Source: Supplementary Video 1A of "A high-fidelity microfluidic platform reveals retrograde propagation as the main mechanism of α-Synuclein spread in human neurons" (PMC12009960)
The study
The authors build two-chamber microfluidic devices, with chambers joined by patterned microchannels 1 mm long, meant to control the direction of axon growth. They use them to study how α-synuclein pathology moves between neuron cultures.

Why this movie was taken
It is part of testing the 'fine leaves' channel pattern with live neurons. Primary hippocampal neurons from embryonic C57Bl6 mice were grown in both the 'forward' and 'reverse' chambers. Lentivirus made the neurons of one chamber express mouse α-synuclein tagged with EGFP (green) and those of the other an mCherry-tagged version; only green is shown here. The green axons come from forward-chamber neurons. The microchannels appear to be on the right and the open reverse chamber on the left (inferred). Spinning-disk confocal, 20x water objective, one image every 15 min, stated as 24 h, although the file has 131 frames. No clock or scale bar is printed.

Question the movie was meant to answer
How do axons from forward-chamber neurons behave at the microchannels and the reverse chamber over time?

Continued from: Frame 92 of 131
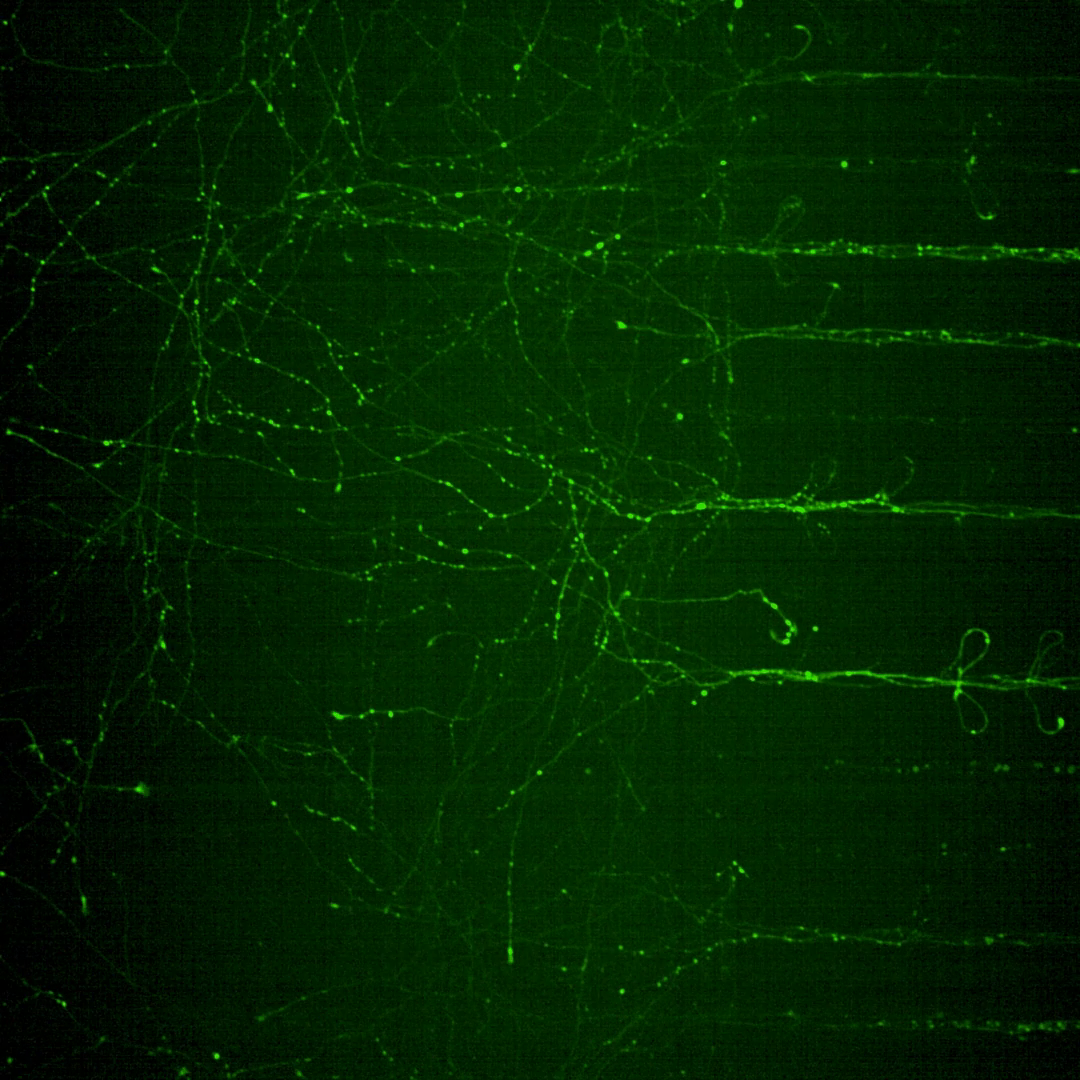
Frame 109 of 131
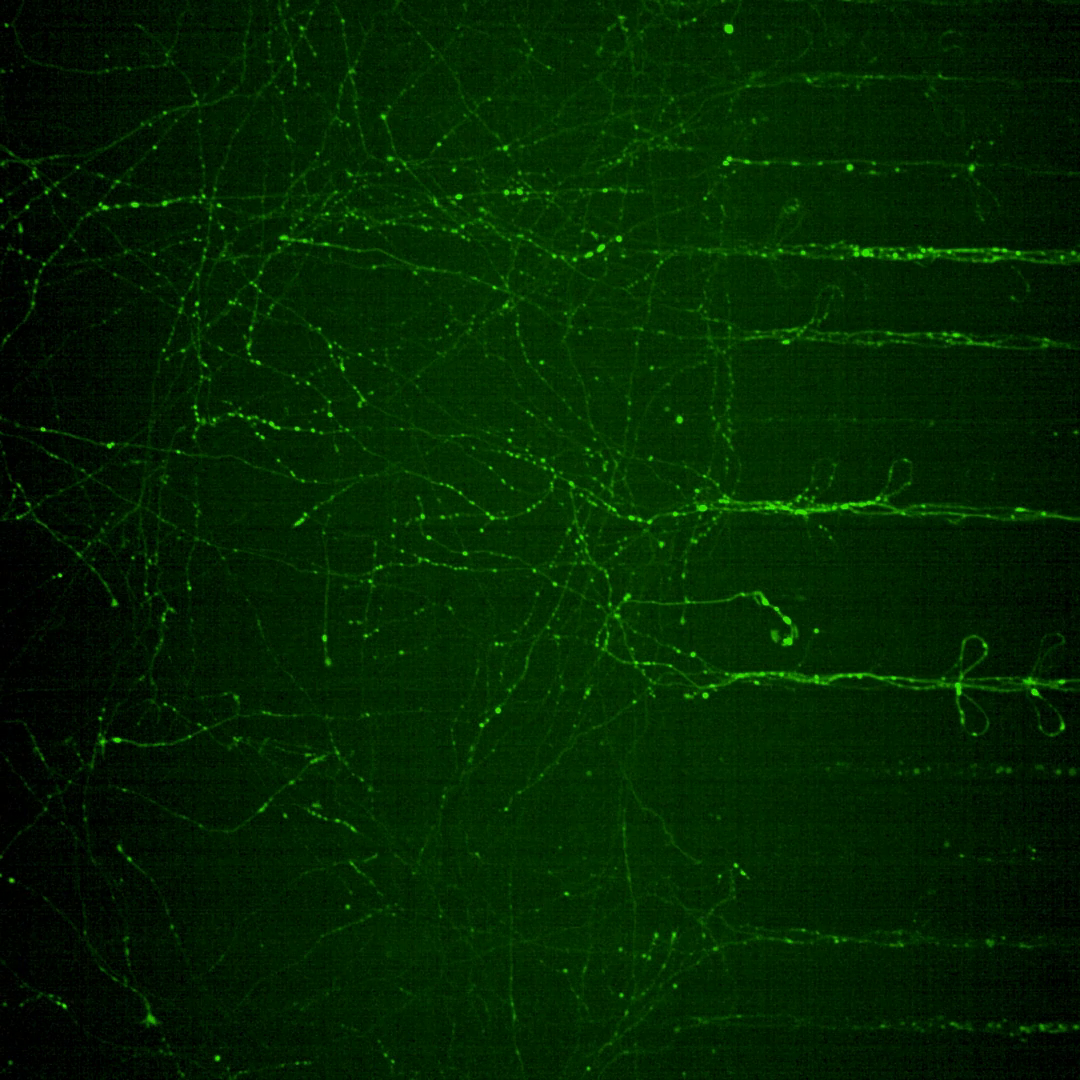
Forward-chamber axons in open space are now growing in every direction, including back. The growth cone that had turned toward the channels waits until about frame 98, then curves across the empty floor and meets other axons by frame 109. Two fainter ones follow similar headings nearby. All remain far from a mouth, so wandering growth alone could explain this.

Contacts slow growth without necessarily ending it. The outward-turning cone from below the brightest exit hesitates at crossing axons around frames 101–103, then reaches the far tract; the tip of the one that descended is no longer visible. The split-exit front crosses much of the chamber, while a mid-chamber cone descends quickly and slows after about frame 106.

New loops close on the brightest bundle by about frame 100 and on the split-exit channel by frame 109. In the lower bundle's next leaf inward, a tip that had waited at the blind end through about frame 100 regains the stem by about frame 109. The circling tip pauses at the entrance of its lower leaf until about frame 101, then moves on, so leaves cost an axon time even when it keeps growing. The re-entered process remains tightly curled in its leaf beside the faint axon's tip, consistent with trapping; neither gets past this first leaf.

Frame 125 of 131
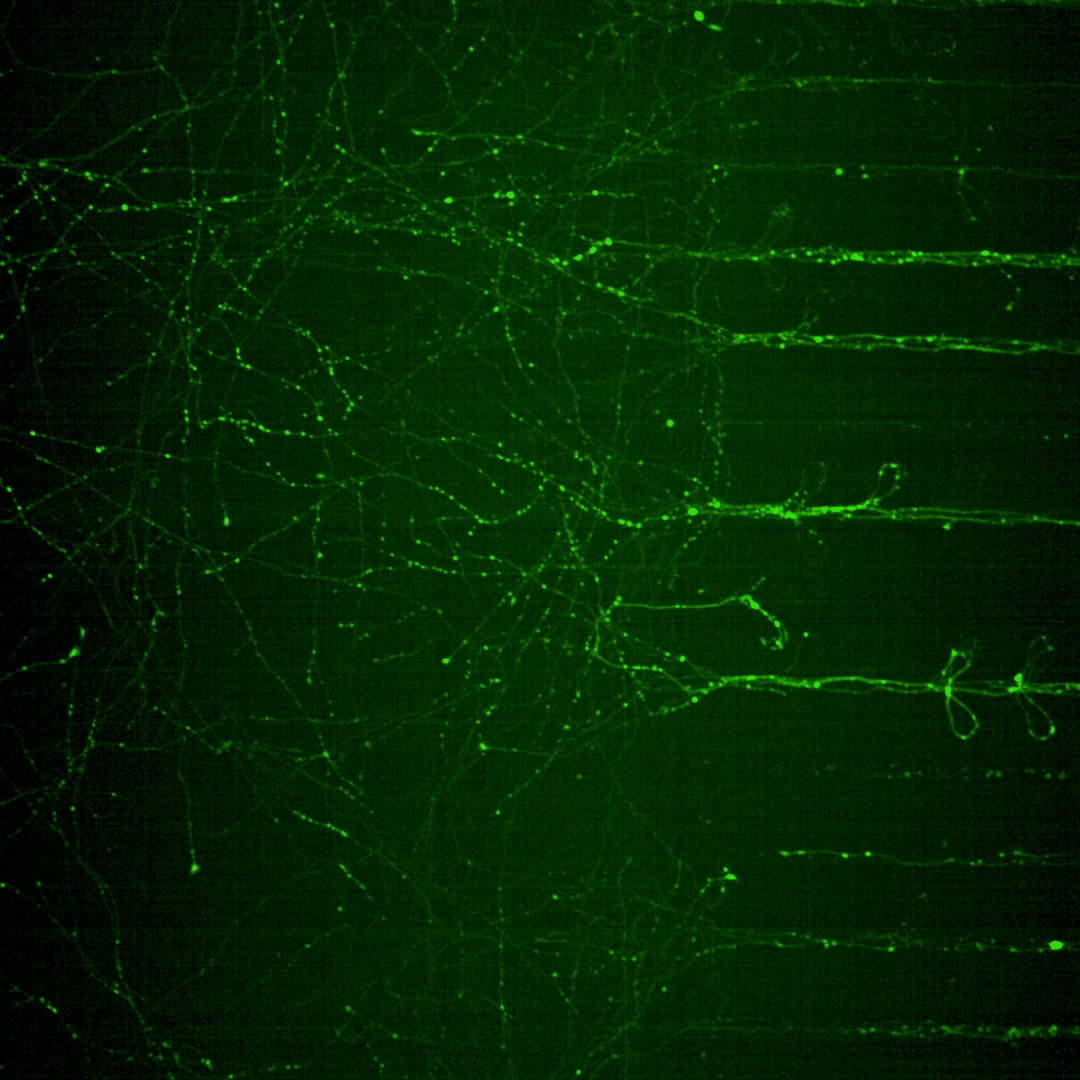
Forward-chamber axons are still arriving, both through channels and into open space. A bright front enters the second channel below the lower bundle around frame 112, where label was sparse, and advances almost steadily toward the mouth at about one channel spacing per hour. In the second channel from the top, a growth cone that reached the mouth at about frame 109 crosses it without slowing and pushes well outward. From about frame 117, another bright process from the split exit slants across to axons from the next channel up, suggesting that it follows or fasciculates with them. Near the far tract, a new cone descends quickly from about frame 120.

Leaf loops can be pulled in. The lower bundle's upper loop draws away from the blind end by roughly a quarter of its length between about frames 106 and 121, while the circling tip advances through the opposite leaf; towing by that growth cone could tighten the loop behind it. The tip leaves the lower leaf at about frame 120 and appears at the upper one again. The split-exit loop shrinks to a short side process, by retraction, tension or fading, while the brightest bundle's outer loop persists and brightens.

The re-entered process partly loses its rounded curl, and a fine sprout appears near its bend around frames 124–125, perhaps probing another route. It has not penetrated deeper.

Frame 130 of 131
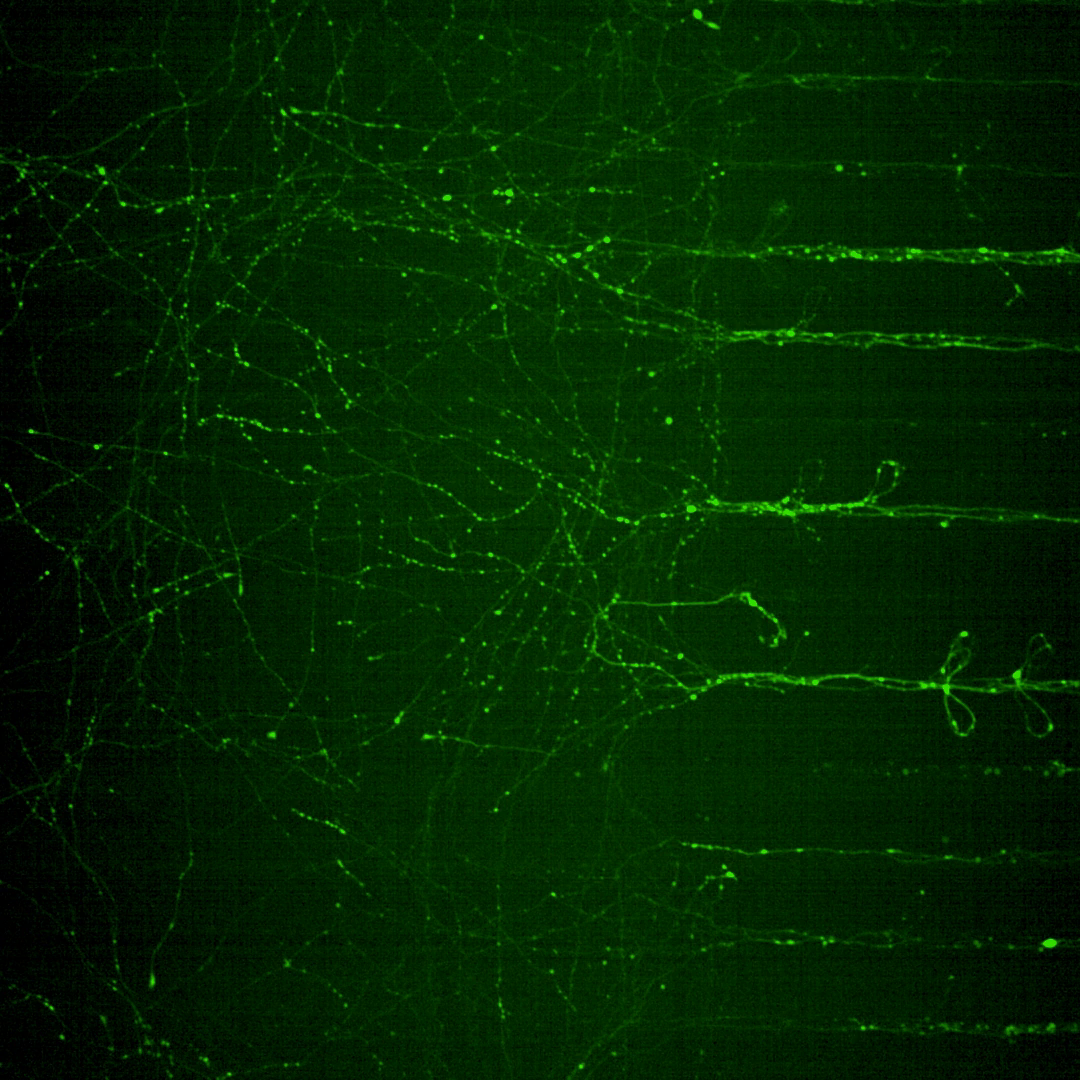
Forward-chamber axons are still elongating at the end, and most active growth cones in the chamber head outward. The pioneer in the second channel below the lower bundle crosses the mouth at about frame 127 and then stops just outside for the last frames, perhaps because it has lost its walls. The cone from the second channel from the top advances steadily, as does the one descending from the far tract.

Contact does not fix direction. Near the far tract, one cone enters from the edge and grows toward the channels while another grows outward along nearly the same path, so axons probably offer adhesive tracks usable both ways. A third, formerly paused, descends onto that crossing.

In the lower bundle, the circling tip follows the wall of the upper leaf back to its blind end by about frame 130, outside the loop that had been drawn in, while bright label moves into the opposite leaf. A faint arc at the split exit suggests that its loop had partly faded rather than simply retracted. The re-entered process's fine sprout has gone and its end is still hooked in the first leaf, consistent with failed probing; neither re-entered axon has gone farther.

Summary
Forward-chamber hippocampal axons, filled with α-synuclein-EGFP, grew through channels into the reverse chamber and built a dense network over it. Times assume 15 min per frame; the frames then span about 32 h, not the stated 24 h. At the start, axons ran straight in channels and fanned out at the mouths. Growth cones probably followed whatever they touched: channel walls, curved leaf walls or other axons. One outlined a leaf of the brightest bundle and rejoined that bundle by frame 13 (3 h). A faint axon turned back, passed a mouth by frame 28 (about 7 h) and curled in the first leaf by frame 34. A pioneer left a channel with no visible label around frames 41–43 (10–10.5 h). Another front slowed near its exit and split from about frame 58 (14 h); a follower passed that point without stopping by frame 92 (about 23 h). In the lower bundle, what appears to be one tip circled between opposite leaves from before frame 34 to the end. In open space, axons stalled, restarted, crossed one another and sometimes turned back, as around frames 88–109 (22–27 h). New axons were still arriving at frame 130.

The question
Forward-chamber axons traverse the channels repeatedly: nearly every bright front inside the channels ran outward. Leaves detour or hold some of them but do not block passage. In the reverse chamber the axons separate, pause and spread in many directions, giving a much denser network by frames 109–130 than in frame 1. Two turned back into one channel between the two brightest bundles, the faint axon by frame 28 and a beaded process that ran into the same leaf by frame 64. Neither passed that leaf by frame 130. Their path matches leaf outlines elsewhere, so trapping is likely, though the walls are not imaged here. A companion movie of labelled reverse-chamber neurons shows the same geometry: axons line successive leaf pairs and most fronts stay within about the first five, although a few go farther. Without straight channels for comparison, these movies cannot measure how strongly the design favours one direction.

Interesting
1. A leaf pair can act as a closed circuit. In the lower bundle a tip alternated lower and upper leaves for about 24 h, entering along the mouth-side wall each time; one in the second channel from the top did the same at least through frame 65. Each leaf seems to aim the tip at its partner. Confidence is fairly high for the path, lower that one growth cone made every lap. Label single axons sparsely, and compare paired with staggered leaves.

2. Loops differ in persistence, and tension may be one reason. The lower bundle's upper loop drew in between about frames 106 and 121 as the tip advanced through the opposite leaf, whereas the split-exit loop mostly faded. Image walls, membrane and microtubules together, and cut single loops by laser to test tension.

3. Some processes are lost while others grow. The bulb-tipped branch, at a leaf's blind end, loses its stalk by about frame 73, and its bulb falls steadily to about a quarter of its starting signal while the adjacent bundle stays bright, which argues against simple bleaching. The long descending axon shortens before it disappears. Pruning or degeneration are possible; confidence in the cause is low. Compare EGFP alone with α-synuclein-EGFP, adding a membrane dye and degeneration markers.

